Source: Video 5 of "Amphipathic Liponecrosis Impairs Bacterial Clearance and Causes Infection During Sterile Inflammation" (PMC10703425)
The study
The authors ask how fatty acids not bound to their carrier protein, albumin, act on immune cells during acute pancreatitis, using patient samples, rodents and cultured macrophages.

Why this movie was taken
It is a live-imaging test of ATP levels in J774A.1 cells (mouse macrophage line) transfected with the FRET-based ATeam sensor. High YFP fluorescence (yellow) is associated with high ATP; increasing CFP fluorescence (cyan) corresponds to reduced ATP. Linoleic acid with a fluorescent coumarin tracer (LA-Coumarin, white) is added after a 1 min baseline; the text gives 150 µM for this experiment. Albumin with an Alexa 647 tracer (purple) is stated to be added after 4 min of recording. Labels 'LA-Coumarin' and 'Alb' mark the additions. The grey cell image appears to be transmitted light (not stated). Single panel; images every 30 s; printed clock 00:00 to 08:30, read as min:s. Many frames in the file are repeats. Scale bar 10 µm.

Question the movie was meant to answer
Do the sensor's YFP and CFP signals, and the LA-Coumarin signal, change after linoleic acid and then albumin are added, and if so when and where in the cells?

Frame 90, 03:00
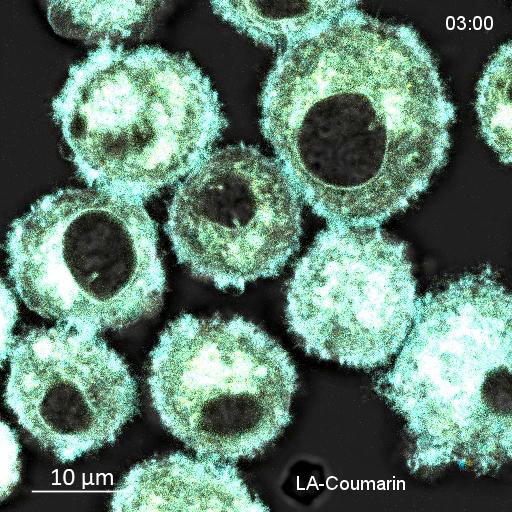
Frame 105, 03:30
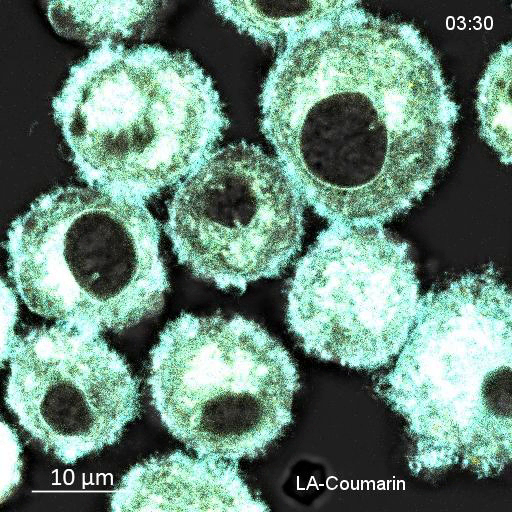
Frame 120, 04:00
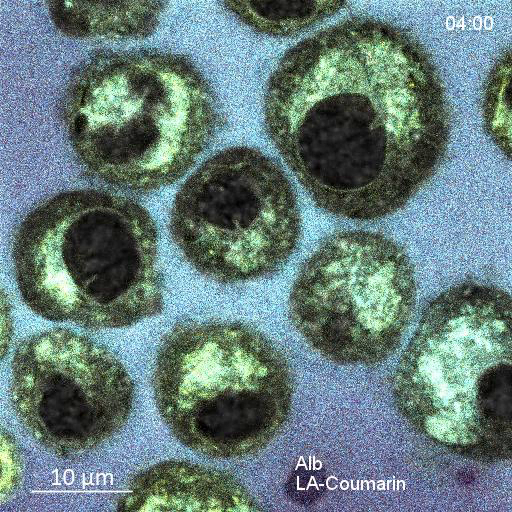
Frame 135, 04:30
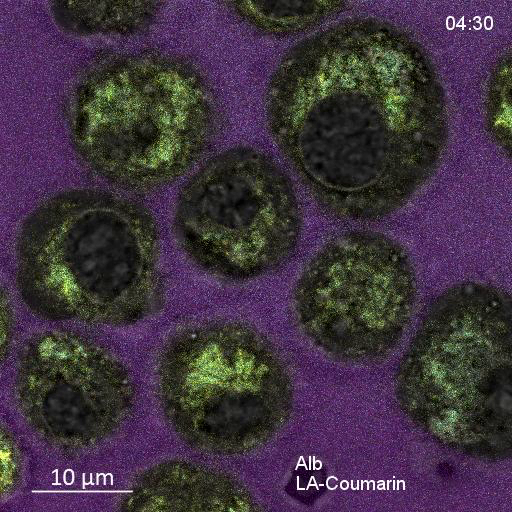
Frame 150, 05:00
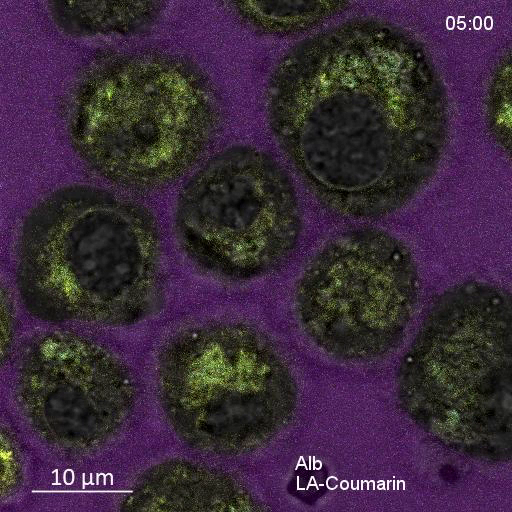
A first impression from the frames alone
Albumin clears the periphery and nuclear rims before the perinuclear organelle pools, briefly exposing a CFP excess confined mostly to those pools. Seen: at 04:00 the margins, peripheral cytoplasm and nuclear rims have lost most of their signal, while the perinuclear pools stay close to white; by 04:30 the pools have cleared too, last in the right-hand cell. During loading (01:30-03:30) tracer covered sensor and sensor-free regions alike, so 04:00 is the one time point where the two start to separate. Inference: either organelle membranes, perhaps mitochondrial, release fatty acid more slowly than plasma membrane and nuclear envelope, or part of the remaining CFP is real loss of FRET from low ATP that recovers by 04:30. The right-hand cell argues for tracer, because it had a weak sensor pool at baseline yet shows one of the strongest pools at 04:00.

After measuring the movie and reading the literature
Inner pools lose fatty-acid dye slightly later
When albumin strips fluorescent fatty acid from macrophages, the bright pools beside the nucleus stay lit a little longer than the rest of the cell in both ATP-sensor movies, but most of their cyan glow is the dye itself, not a reading of ATP.

What cannot be tested here comes first: there are no raw channels, no coumarin-without-sensor control, no unlabelled fatty acid, and only one image during the event. The JC-1 movies, the nearest sensor-free test, came out against slow mitochondrial release.

Albumin binds fatty acids, and here it pulls labelled linoleic acid out of macrophages between 03:30 and 04:30. The reader saw perinuclear pools outlast edges and nuclear rims at 04:00, and suggested two release rates or a glimpse of real ATP loss.

The pools do outlast the rest. They keep 0.48-0.72 of added green at 04:00, against 0.27-0.52 in sensor-free inner cytoplasm and 0.25-0.34 at the periphery. Saturation inflates this: up to 55% of pool pixels were clipped, and in green the matched, unclipped gap nearly vanished. Green is lowered by fading sensor yellow, so I repeated the test in blue. With equal starting brightness and no clipping, pools still kept more in 8 of 8 cells, and in 4 of 4 in the oleic acid movie. In the tracer-dominated signal this held in 9 of 9 evaluable cells, but the gap was only 0.01-0.07 in seven of them. A display offset could give part of it.

Two other parts fail. Nuclear rims fall with their neighbouring cytoplasm in both cells measured and remain visible. The outer band is not consistently ahead of other non-pool cytoplasm (3-5 of 8 cells). So the split is pools against everything else, not edge against centre.

The cyan at 04:00 is mostly tracer. Sensor-free medium turns cyan in that image alone; coumarin and sensor share excitation and the CFP band; the paper's separate panels show one membrane pattern. Pool cyan at 04:00 does not follow sensor brightness. It is somewhat higher than cytoplasm predicts, but already so during loading, and in the oleic acid movie only 2 of 4 cells agree.

One thread remains: the small cyan left at 04:30 and 05:00 follows sensor brightness (rho 0.86, 0.83; eight cells; uncorrected for 18 correlations). A black level, bleaching or a real ATP deficit would all fit.

The paper plots whole-cell half-way points (Figs 2I, 3F), not their geography, and states no coumarin correction. I judge this a modest, partly display-driven lag, with a useful caution about tracer in the ATP readout.

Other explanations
1. Display effects (clipping, black offset, gamma) create the pool lag. FOR: up to 55% green clipping; retention rises with brightness in all compartments; green-matched gap small. AGAINST: lag remains in brightness-matched, unclipped blue, 12 of 12 cells, and in Video 6 with <=1% blue clipping. Explains most of the size: 0.6; all of it: 0.35.
2. Real FRET loss is a major part of pool cyan at 04:00 and recovers by 04:30. FOR: C exceeds prediction in pools relative to cytoplasm; matched C lag in 6 of 6 Video 5 cells. AGAINST: W lags too; Video 6 2 of 4; excess present since 01:30; no scaling with sensor at 04:00; medium is cyan. Main cause 0.07; minor part 0.3.
3. Small sensor-linked cyan residue at 04:30-05:00. FOR: rho 0.86/0.83, n=8; published LA ratio stays about 2.7 after albumin. AGAINST: sensor CFP just under a black level would be lifted by traces of tracer; pool yellow falls below baseline (bleaching); many correlations tried. Association 0.65; caused by ATP 0.25.
4. Edge-first wave from outside inward. FOR: margins look dark first. AGAINST: outer band not lower than adjacent cytoplasm in most cells. 0.2.
5. Cell shape or focus change at albumin addition. Margins visibly retract; cannot be excluded as a contributor: 0.3.

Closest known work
Nearest, opened: PMC10703425 (source). Same tracer, same movies, whole-cell half-way point on albumin. Left as new: pools lag by compartment in 12 of 12 sensor-movie cells (size uncertain), and a direct sign of coumarin in the CFP channel from the medium. PMC10077588 (opened at passages): coumarin fluorescence used to locate caged fatty acids at outer leaflet or internal membranes; no albumin removal, no ATP sensor. PMC3467455 (word search only, no match on albumin; abstract): intracellular trapping of fatty acids. PMC6468510 (abstract): bleed-through and autofluorescence trouble CFP/YFP FRET. PMC3807659 (abstract): back-exchange separates plasma-membrane from internal BODIPY-sphingomyelin, the same principle for another lipid. Albumin back-extraction of fatty acids is established knowledge.

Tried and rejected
My first submission judged the pool lag not established from green matching; blue and W tests reversed that, so the claim was changed. It also gave 5 of 8 cells with 04:00 pool/cytoplasm ratio between the 01:30 and 02:00 values; the correct count is 6 of 8, and 2 above, meaning the raw pool contrast at 04:00 is mostly no greater than during loading. The pool/periphery ratio exceeds both early values in 7 of 8. Edge-first was claimed and is withdrawn after a check. A better JC-1 test failed at segmentation (whole frame taken as one cell) and is discarded; a check is the only JC-1 measurement, and its outer band is contaminated by albumin purple. Nuclear segmentation failed in the central cell; Video 6 cell merge in a check was split in a check, and one Video 6 cell was lost there. Positive link of 04:00 cyan with tracer load not significant (best rho 0.67, p=0.07). Cannot be run here: raw channels, coumarin without sensor, unlabelled fatty acid, sampling faster than 30 s. Eight literature searches (open titles and abstracts only) found no compartment-resolved albumin stripping of a coumarin fatty acid.

